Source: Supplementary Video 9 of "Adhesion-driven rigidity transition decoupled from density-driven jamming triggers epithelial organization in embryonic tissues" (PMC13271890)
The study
The authors alter cell density and cell-cell adhesion in early zebrafish embryos and in explants (blastoderm cut off the embryo at high stage and kept in medium, where the outer enveloping layer heals around the deep cells), and examine tissue mechanics and organization.

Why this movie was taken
It is a knockdown condition, to be compared with control explants in other movies. The explant comes from an embryo injected with a morpholino against Lsr, a tricellular-junction protein. The caption body says "control MO", but its heading and the label in the frames say Lsr MO. Magenta: α-catenin-citrine, marking cell membranes. Green: dextran-647, injected into the interstitial fluid. Light-sheet 3D projections, three panels. Left: time-lapse, one image every 20 min, clock 0 to 200 min, about 30%–75% epiboly equivalent. Middle and right: the volume at fixed times, 0 min and 120 min (about 60% epiboly), shown rotating, so changes there are changes of view, not time. Scale bars 100 µm.

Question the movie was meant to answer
How is the interstitial fluid distributed in an explant with reduced Lsr, and does this change over time?

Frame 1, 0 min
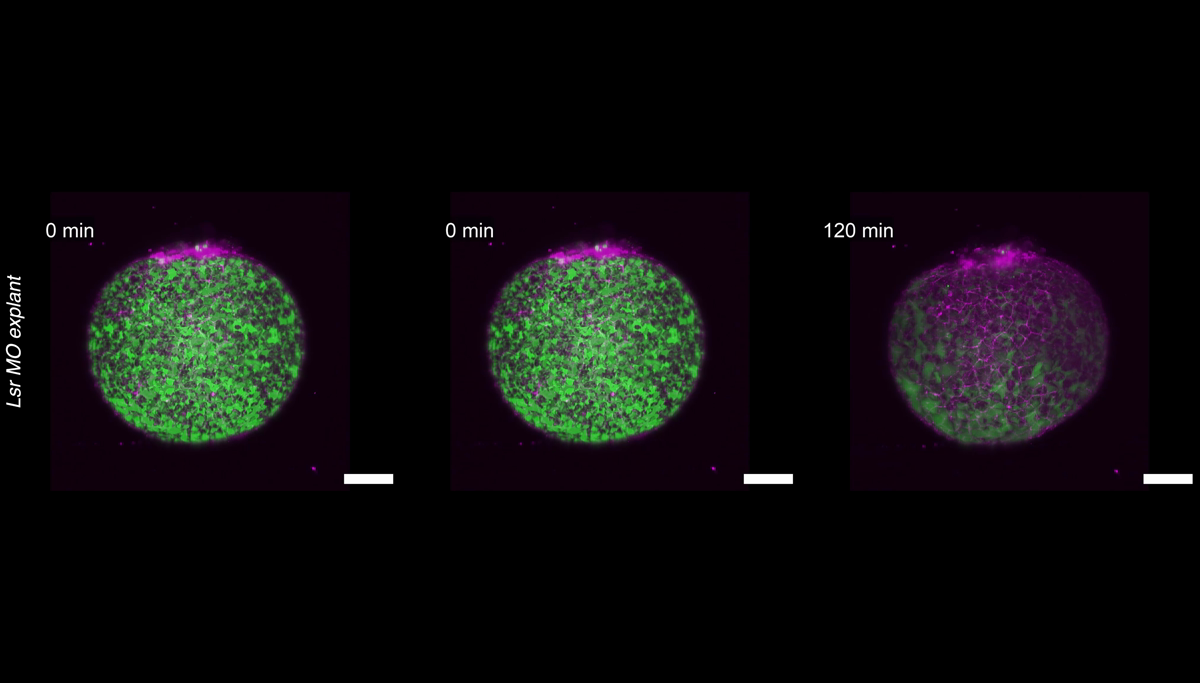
The explant is an isolated blastoderm, with deep cells enclosed by the enveloping layer, an epithelium that heals over the cut. In zebrafish blastoderm generally, the deep cells adhere through cadherin and α-catenin, which links the adhesion complex to actin, while interstitial fluid fills the spaces they leave; the surface epithelium's tight junctions help keep it inside. How far cells spread their contacts sets how much space is left and whether the gaps connect. Lsr (angulin-1) marks tricellular corners and recruits tricellulin in other epithelia. Its knockdown therefore tests whether sealing where three cells meet governs where fluid collects, either among the deep cells or through leakiness of the surface layer.

At about 30% epiboly equivalent, the tissue is loosely packed and fluid-rich. Dextran fills many angular, often concave pockets throughout the visible explant, some roughly cell-sized and apparently joined, as expected for gaps between rounded cells with incomplete contacts. No single large cavity has formed. The dense α-catenin patch at one pole is probably the healed cut edge, or damaged cells there. The fixed 120 min volume already shows weaker, patchier dextran, so fluid or tracer distribution must change; the time-lapse should show how. Dextran brightness alone does not measure fluid volume.

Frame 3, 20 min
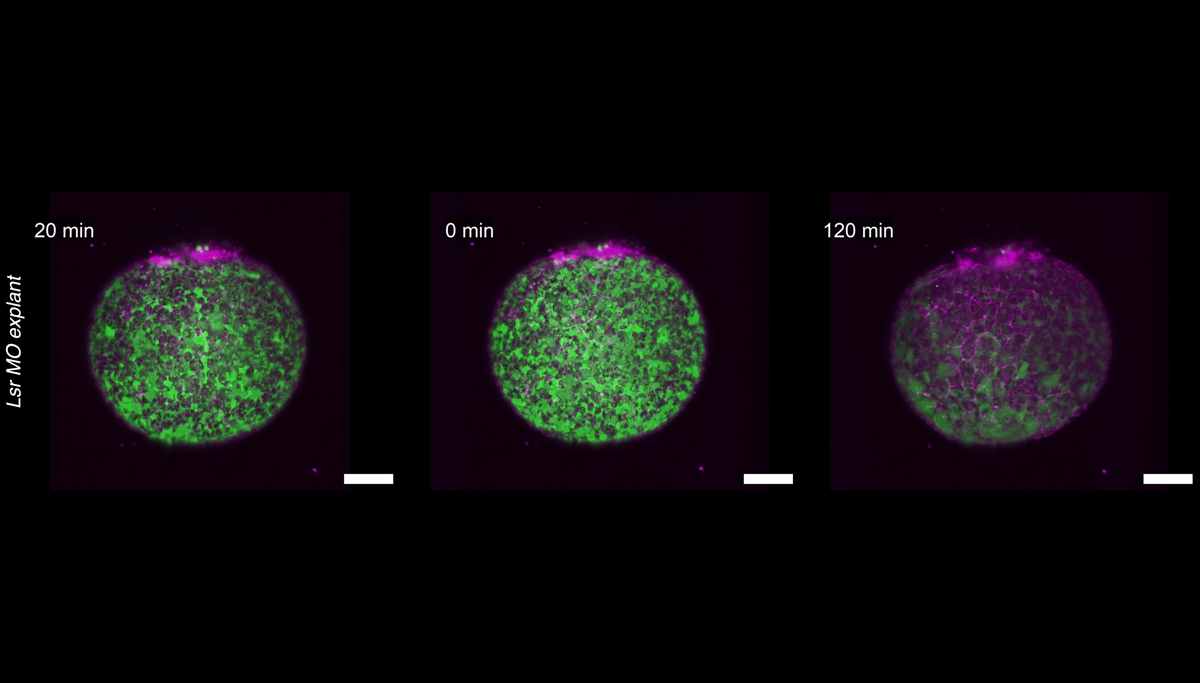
The deep cells have begun to close up the space between them, unevenly across the explant. Dextran pockets have thinned most in the half nearest the α-catenin-rich pole, where more rounded, dextran-free cell outlines now show with narrow gaps between them. Toward the opposite pole, large angular pockets persist. Some of the remaining fluid lies in short chains running between cells, so the gaps still seem to connect locally rather than being sealed off at each corner.

Growing cell-cell contacts would squeeze fluid out of the narrowest gaps and into wider ones, and that is probably part of what is happening. Leakage through the healing edge or the Lsr-depleted surface layer could also remove tracer. Bleaching alone would dim the tissue evenly and not favour one pole. The explant's outline has hardly changed, so there is no sign yet of a large loss of total volume, and no single cavity has formed.

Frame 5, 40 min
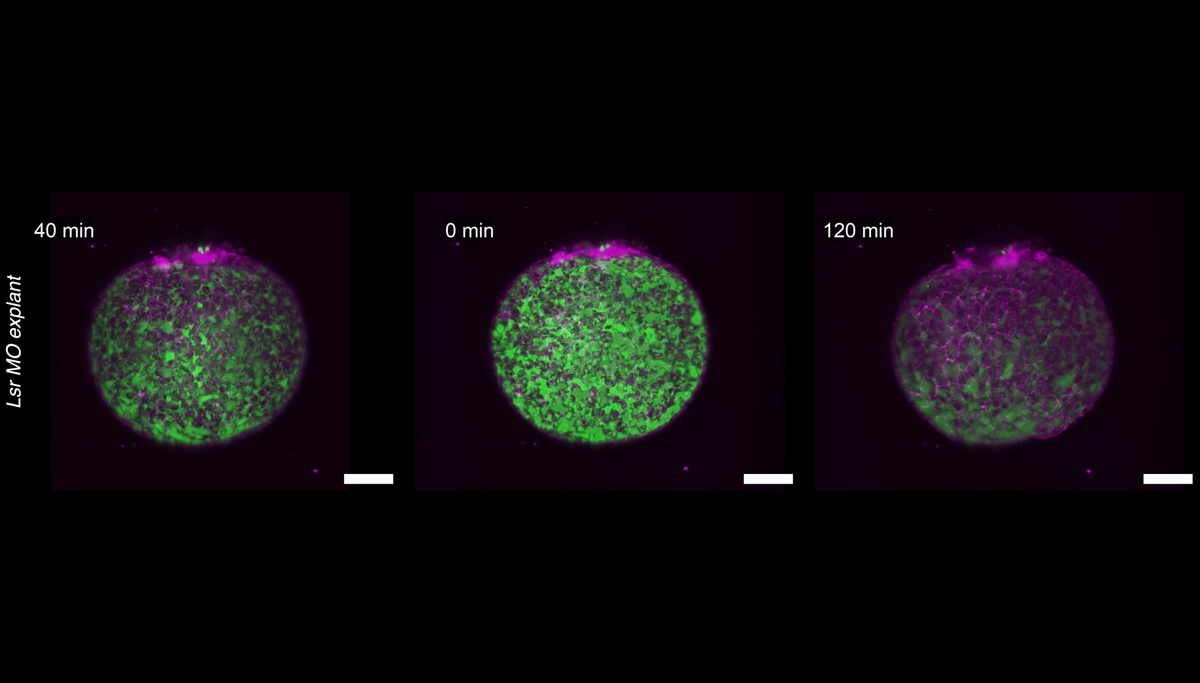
The deep cells keep closing their gaps, and the loss of fluid-filled space now reaches the middle of the explant. The chained, cell-sized pockets seen there at 20 min have mostly shrunk or broken up into smaller, separate angular ones. Near the α-catenin-rich pole only scattered pockets remain, while toward the opposite pole dextran still fills broader, softer-edged patches, so the unevenness persists.

α-catenin now traces thin lines across the middle and upper tissue, consistent with longer cell-cell contacts, though weaker dextran would also unmask membranes already there. Spreading contacts probably narrow the channels and strand fluid at multicellular corners. The surviving pockets are dimmer too, which points to some tracer dilution, leakage or bleaching as well.

The outline is almost unchanged and no large cavity has appeared in view. Fluid lost from these gaps has therefore either moved deeper, where this projection shows it poorly, or been offset by volume elsewhere. The control-morpholino explant also empties first near its α-catenin-rich pole by this time, so that pattern cannot be assigned to Lsr loss. The control's fluid is, however, already starting to run together in its middle, which is not seen here.

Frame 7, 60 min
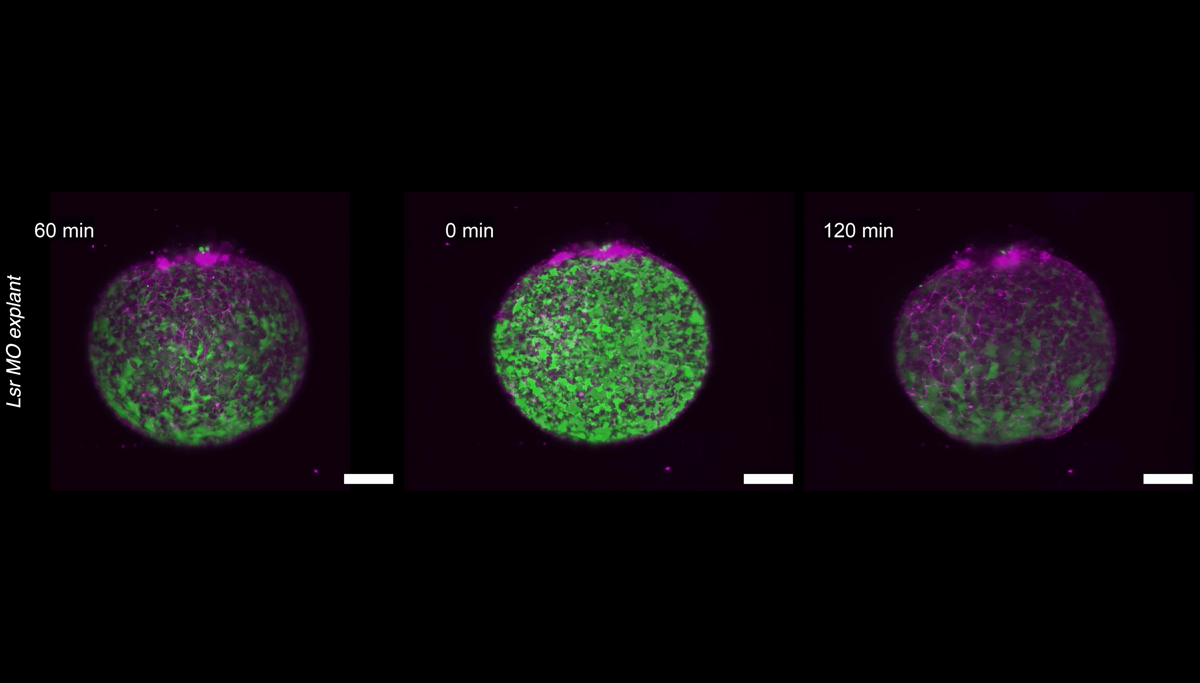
The deep-cell tissue is becoming more polarised in its fluid content. Around the α-catenin-rich pole and into the middle, cells have closed more of their gaps, leaving small, faint dextran pockets among longer, branching α-catenin lines. At the opposite pole and along the flanks, dextran still fills broad patches, many stretched parallel to the surface. Those probably lie between deep cells and the enveloping layer, a plausible place for fluid squeezed from the interior to gather, though this projection cannot show such flow or resolve their depth.

Most of the bright angular pockets seen in the middle at 40 min cannot be recognised now, and others of different shape lie nearby. Fluid at multicellular corners is thus probably not trapped for long: cells rearrange and fluid shifts within 20 min, although this interval is too long to follow single pockets.

Persistently bright patches at one pole argue against bleaching as the whole explanation; local leakage remains possible. The outline is still nearly unchanged, with no single large cavity visible.

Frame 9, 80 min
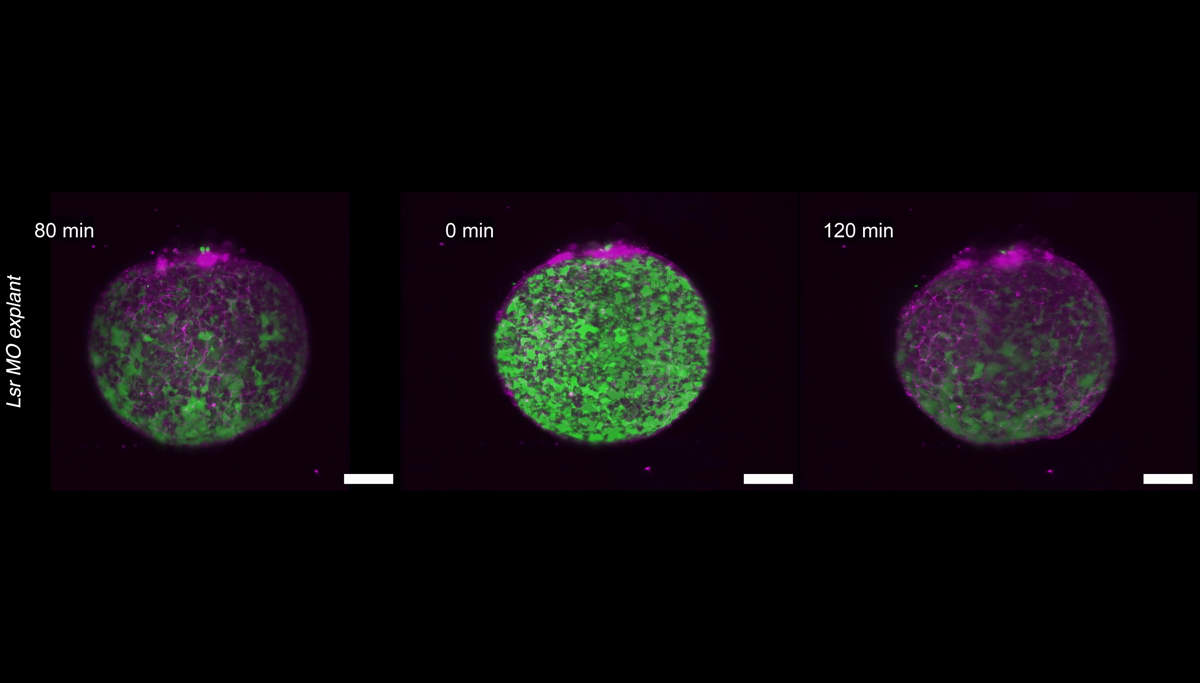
The remaining fluid among the deep cells now looks coarser, concentrated in fewer, larger, well-separated pools. The crowded patches of 60 min have thinned, and distinct accumulations stand out on both flanks and in the half opposite the α-catenin-rich pole, some wider than a single cell. Dextran falls proportionally most near the α-catenin-rich pole, so the pole-to-pole contrast is still growing, about fourfold between the two end quarters.

Between the pools, dark, rounded deep cells are separated by thin dextran seams. α-catenin lines cross the middle in longer, straighter pieces; some may belong to the enveloping layer above, so they are weak evidence for deep-cell contacts. Small gaps probably drain into larger ones through the seams, because curved cell surfaces and adhesion make small gaps costly to keep open. Cells moving apart locally could also create pools, and 20 min sampling cannot separate the two.

In the control-morpholino explant most of the visible fluid has by now run into one broad central pool. Here it has not, the first clear divergence between the two. Dextran is dimmer overall, so tracer loss or bleaching probably contributes, while the unchanged outline gives no sign of collapse.

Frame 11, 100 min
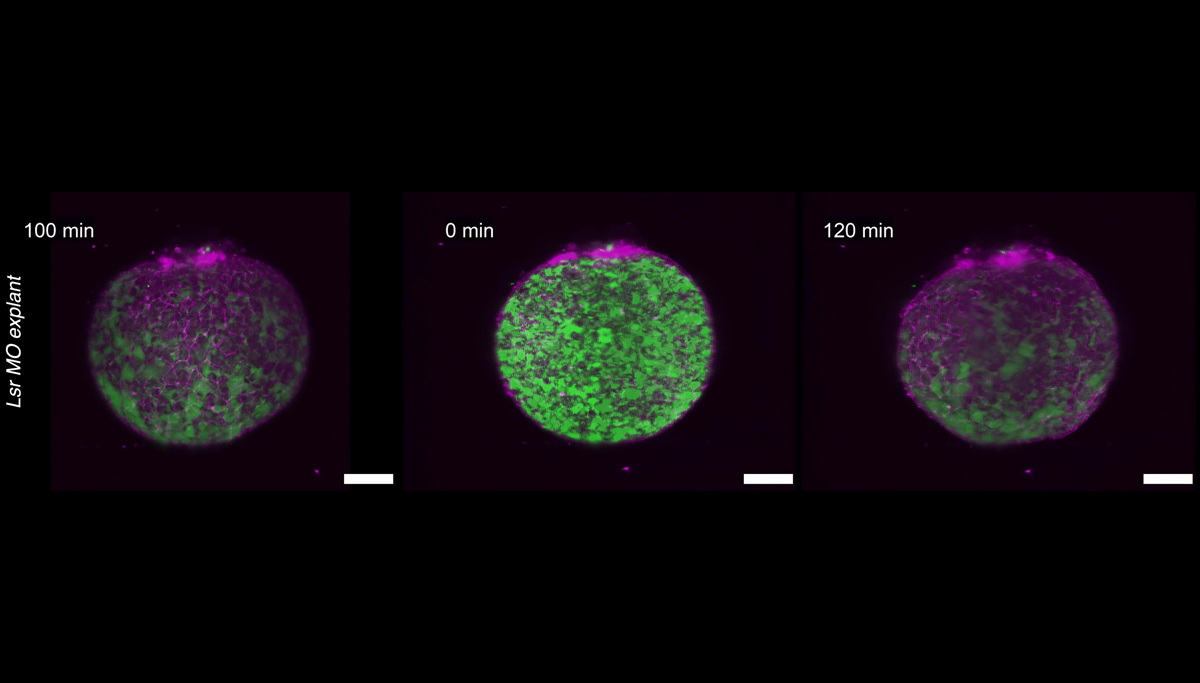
Coarsening of the fluid pools among the deep cells has stalled. The number and typical size of the pools are about the same as at 80 min, but most individual accumulations cannot be recognised: those on the flanks have faded or changed shape, and others with softer edges lie in the half opposite the α-catenin-rich pole. The pools are probably remodelled as cells move and contacts change, rather than growing steadily by drawing in fluid from smaller gaps.

The pole-to-pole contrast persists. Cells near the α-catenin-rich pole and in the upper middle have little dextran between them, while fluid remains along the flanks, one more than the other, and across the opposite half. This fits closer packing near that pole, with looser tissue or fluid under the enveloping layer elsewhere, though the projection cannot separate these.

In the control-morpholino explant the central pool keeps gaining area at this stage, so stalling before a lumen forms is what distinguishes this explant. The explant keeps its size and rounded shape, so dimmer dextran need not mean an equal loss of fluid; leakage, dilution, redistribution in depth and bleaching all remain possible.

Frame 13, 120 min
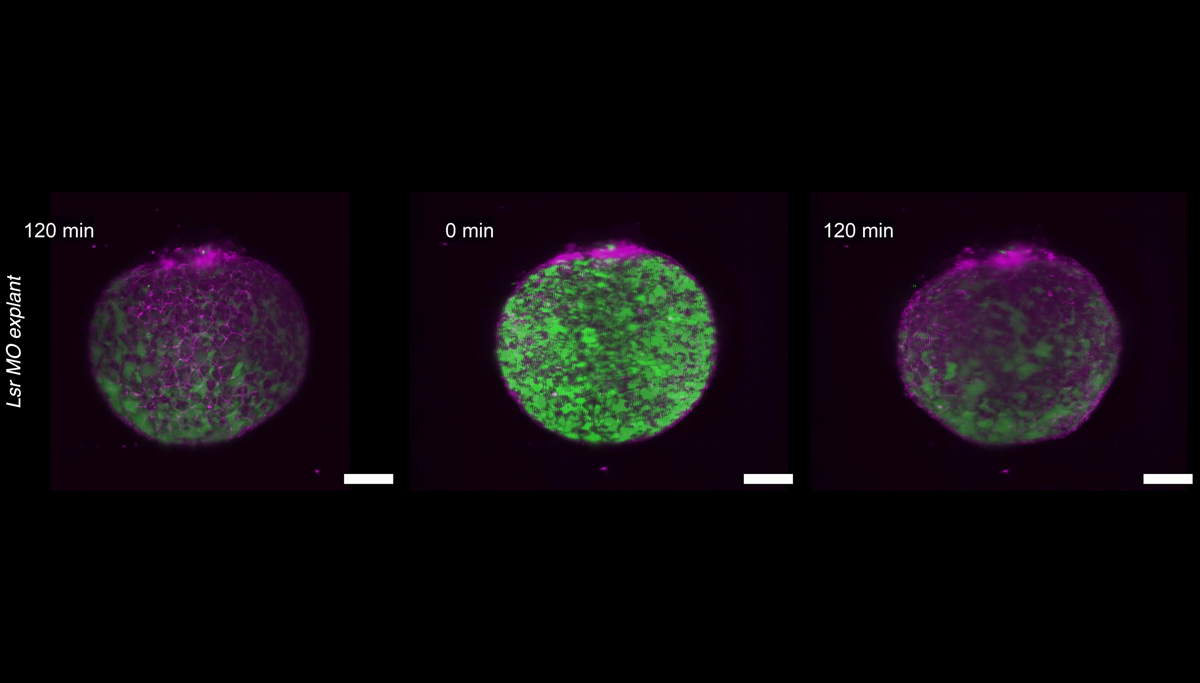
The fluid spaces among the deep cells are still shrinking or losing tracer, but more slowly than in the first hour: mean dextran signal now falls by about a tenth per 20 min, against a fifth at the start. Broader pools persist along one flank and in the half opposite the α-catenin-rich pole, while the other flank stays dimmer.

α-catenin now outlines a clearer polygonal mesh through the middle and upper tissue. In the rotating 120 min volume these polygons lie at the outer face, so many are probably enveloping-layer cells with deep cells and faint dextran seen through them. The mesh therefore says little about deep-cell packing; the missing dextran pockets are the better evidence.

The fixed 120 min volume, seen from another side, also shows fluid-poor tissue near that pole and broad, irregular pools elsewhere. The pole-to-pole difference is therefore not confined to one viewing angle, whereas at 0 min dextran reached almost to the pole.

By about 60% epiboly equivalent, fluid remains scattered: in the rotating views no pool exceeds about 90 µm in equivalent diameter, or 4% of the projected explant. The control-morpholino explant has by now a single lumen about 200 µm across. Fluid has thus failed to gather in this explant, consistent with an effect of Lsr knockdown, though each condition is one example.

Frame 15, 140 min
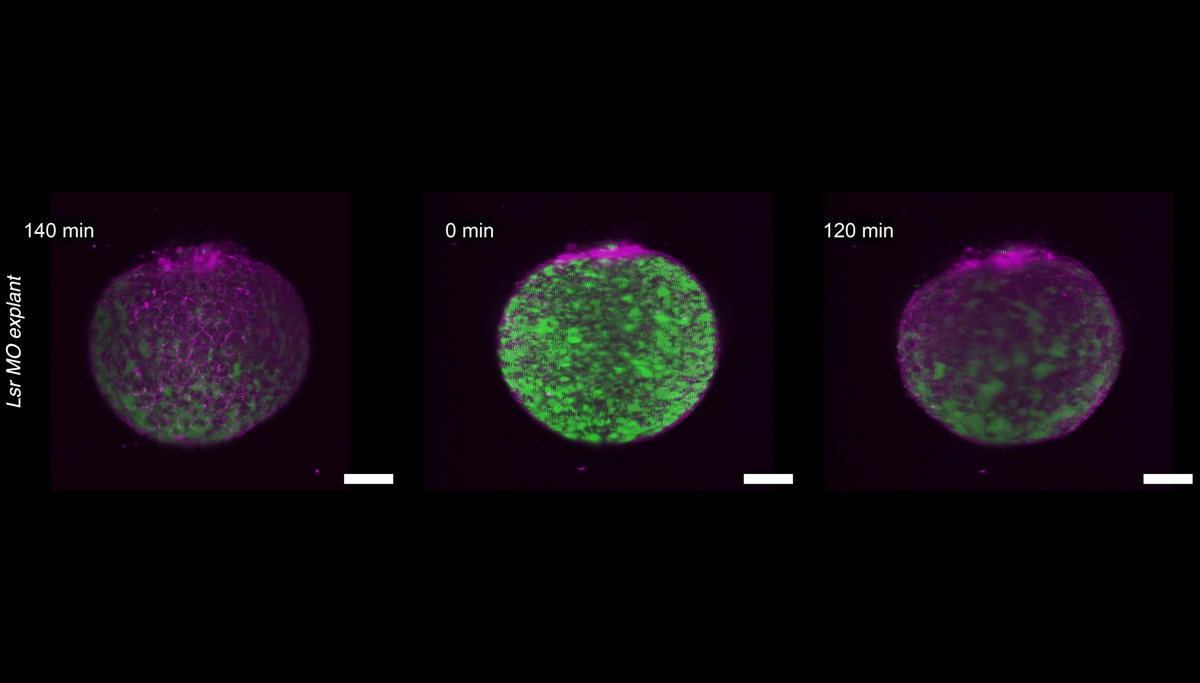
Dextran fades by a similar fraction, about 12 to 18%, from the α-catenin-rich pole to the opposite one. Such even fading points more to tracer leaving, diluting or bleaching than to deep cells closing gaps in one region. The broad pools of 120 min in the opposite half are smaller, dimmer patches, some curving around dextran-free, cell-sized outlines, so local squeezing by cells may add to it. Fluid still lies along both flanks and in that half, and the pole-to-pole difference persists.

α-catenin outlines sharper polygons in the middle and upper tissue, roughly 25–35 µm across, which fits enveloping-layer cells. The dense α-catenin patch at the pole is beginning to loosen into separate clumps and rounded bodies, probably damaged or shed cells at the healed edge.

The outline holds, so the surface layer has not visibly ruptured, though slow leakage remains possible. No pool has grown into a single cavity.

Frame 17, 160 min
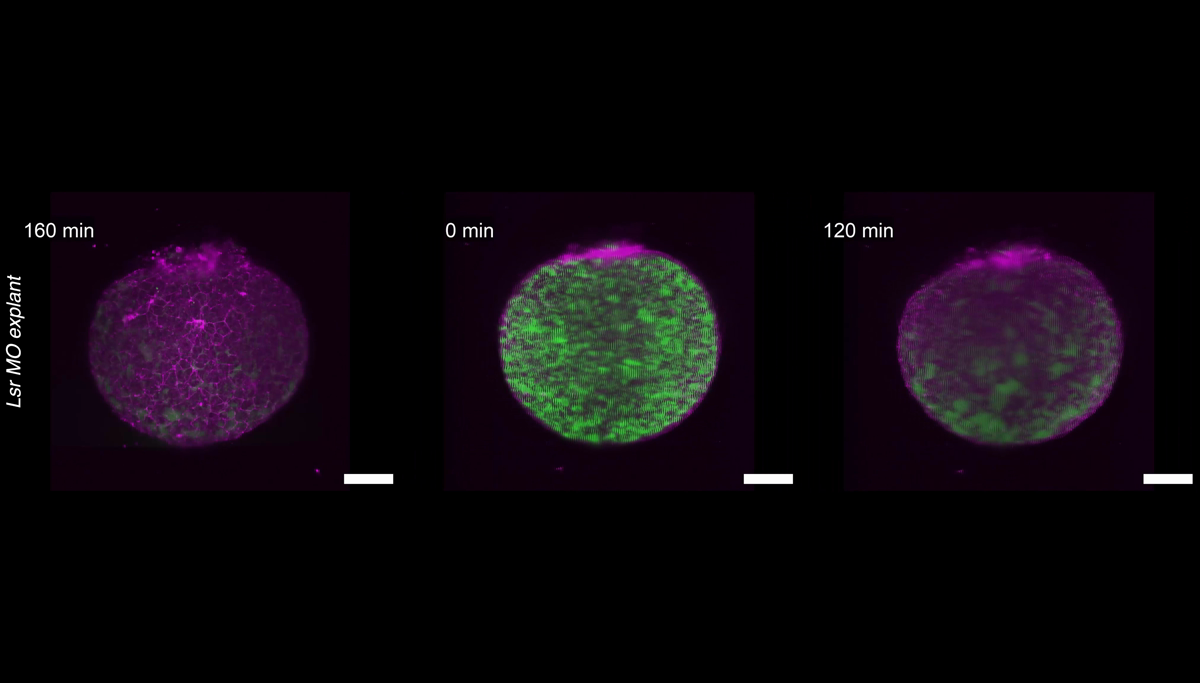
The explant loses tracer abruptly: dextran signal drops by about 44% in these 20 min, the steepest fractional fall so far, while the outline holds. The broad pools in the half opposite the α-catenin-rich pole fade proportionally most, leaving small, faint patches there and along the flanks. A small dextran-bright speck at the surface does not dim in this interval, and the control-morpholino explant loses only about a tenth. Steady bleaching or a display change is therefore an unlikely explanation. Leakage through the surface is more likely; in mammary epithelial cells, angulin-1 knockdown makes the sheet more permeable to molecules up to 40 kDa (PMC8346120).

The surface epithelium now stands out as a continuous sheet, with α-catenin outlining closed polygons into the opposite half, where pools partly hid them at 140 min. Junctions may be gaining α-catenin, but weaker dextran would also unmask them. The sheet shows no visible gaps, although α-catenin marks adherens junctions and cannot report whether tricellular corners are leak-tight.

Bright α-catenin clumps have appeared at mid-surface and on the upper flank, and the pole patch has largely broken into separate bodies. These are probably damaged or extruding cells, or attached fragments. Their arrival with the tracer drop suggests the surface barrier may be failing locally, but no leak is seen directly. No single cavity is visible.

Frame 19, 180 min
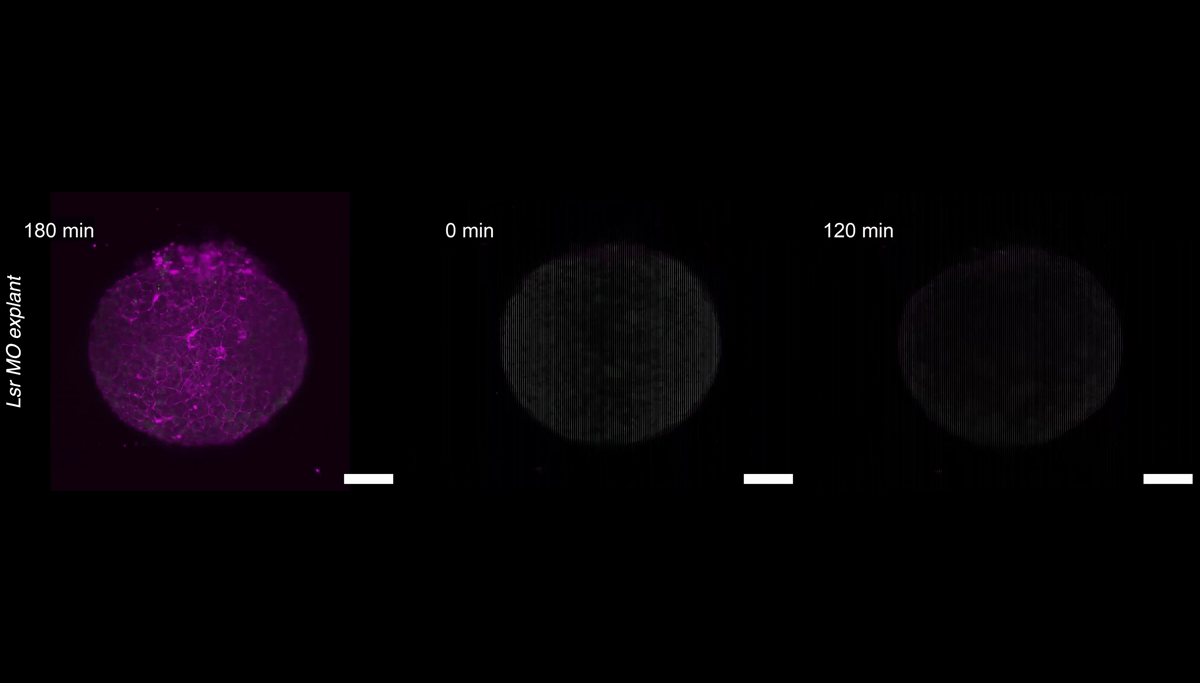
The surface epithelium looks less orderly, and the dextran no longer reports reliably where fluid lies. α-catenin clumps have multiplied across the mid-surface and near the flanks, and between them the polygons are less regular than at 160 min. The already fragmented patch at the α-catenin-rich pole is now a scatter of bright, rounded bodies. These are probably rounding, dying or extruding cells, caused by late stress, light damage or a fragile healed edge; Lsr loss could contribute, since the control-morpholino explant keeps a compact patch and a largely clean surface. The α-catenin background is also higher, so the overall brightening need not mean stronger junctions.

Dextran falls by another 44% or so, leaving only traces, mainly along the lower flanks. The control loses about a tenth and still holds a bright lumen. The explant keeps its size and outline, which argues against collapse. Continued tracer leakage through the disturbed surface layer fits best, with bleaching a smaller part. No cavity is visible, though with so little tracer that is now weak evidence.

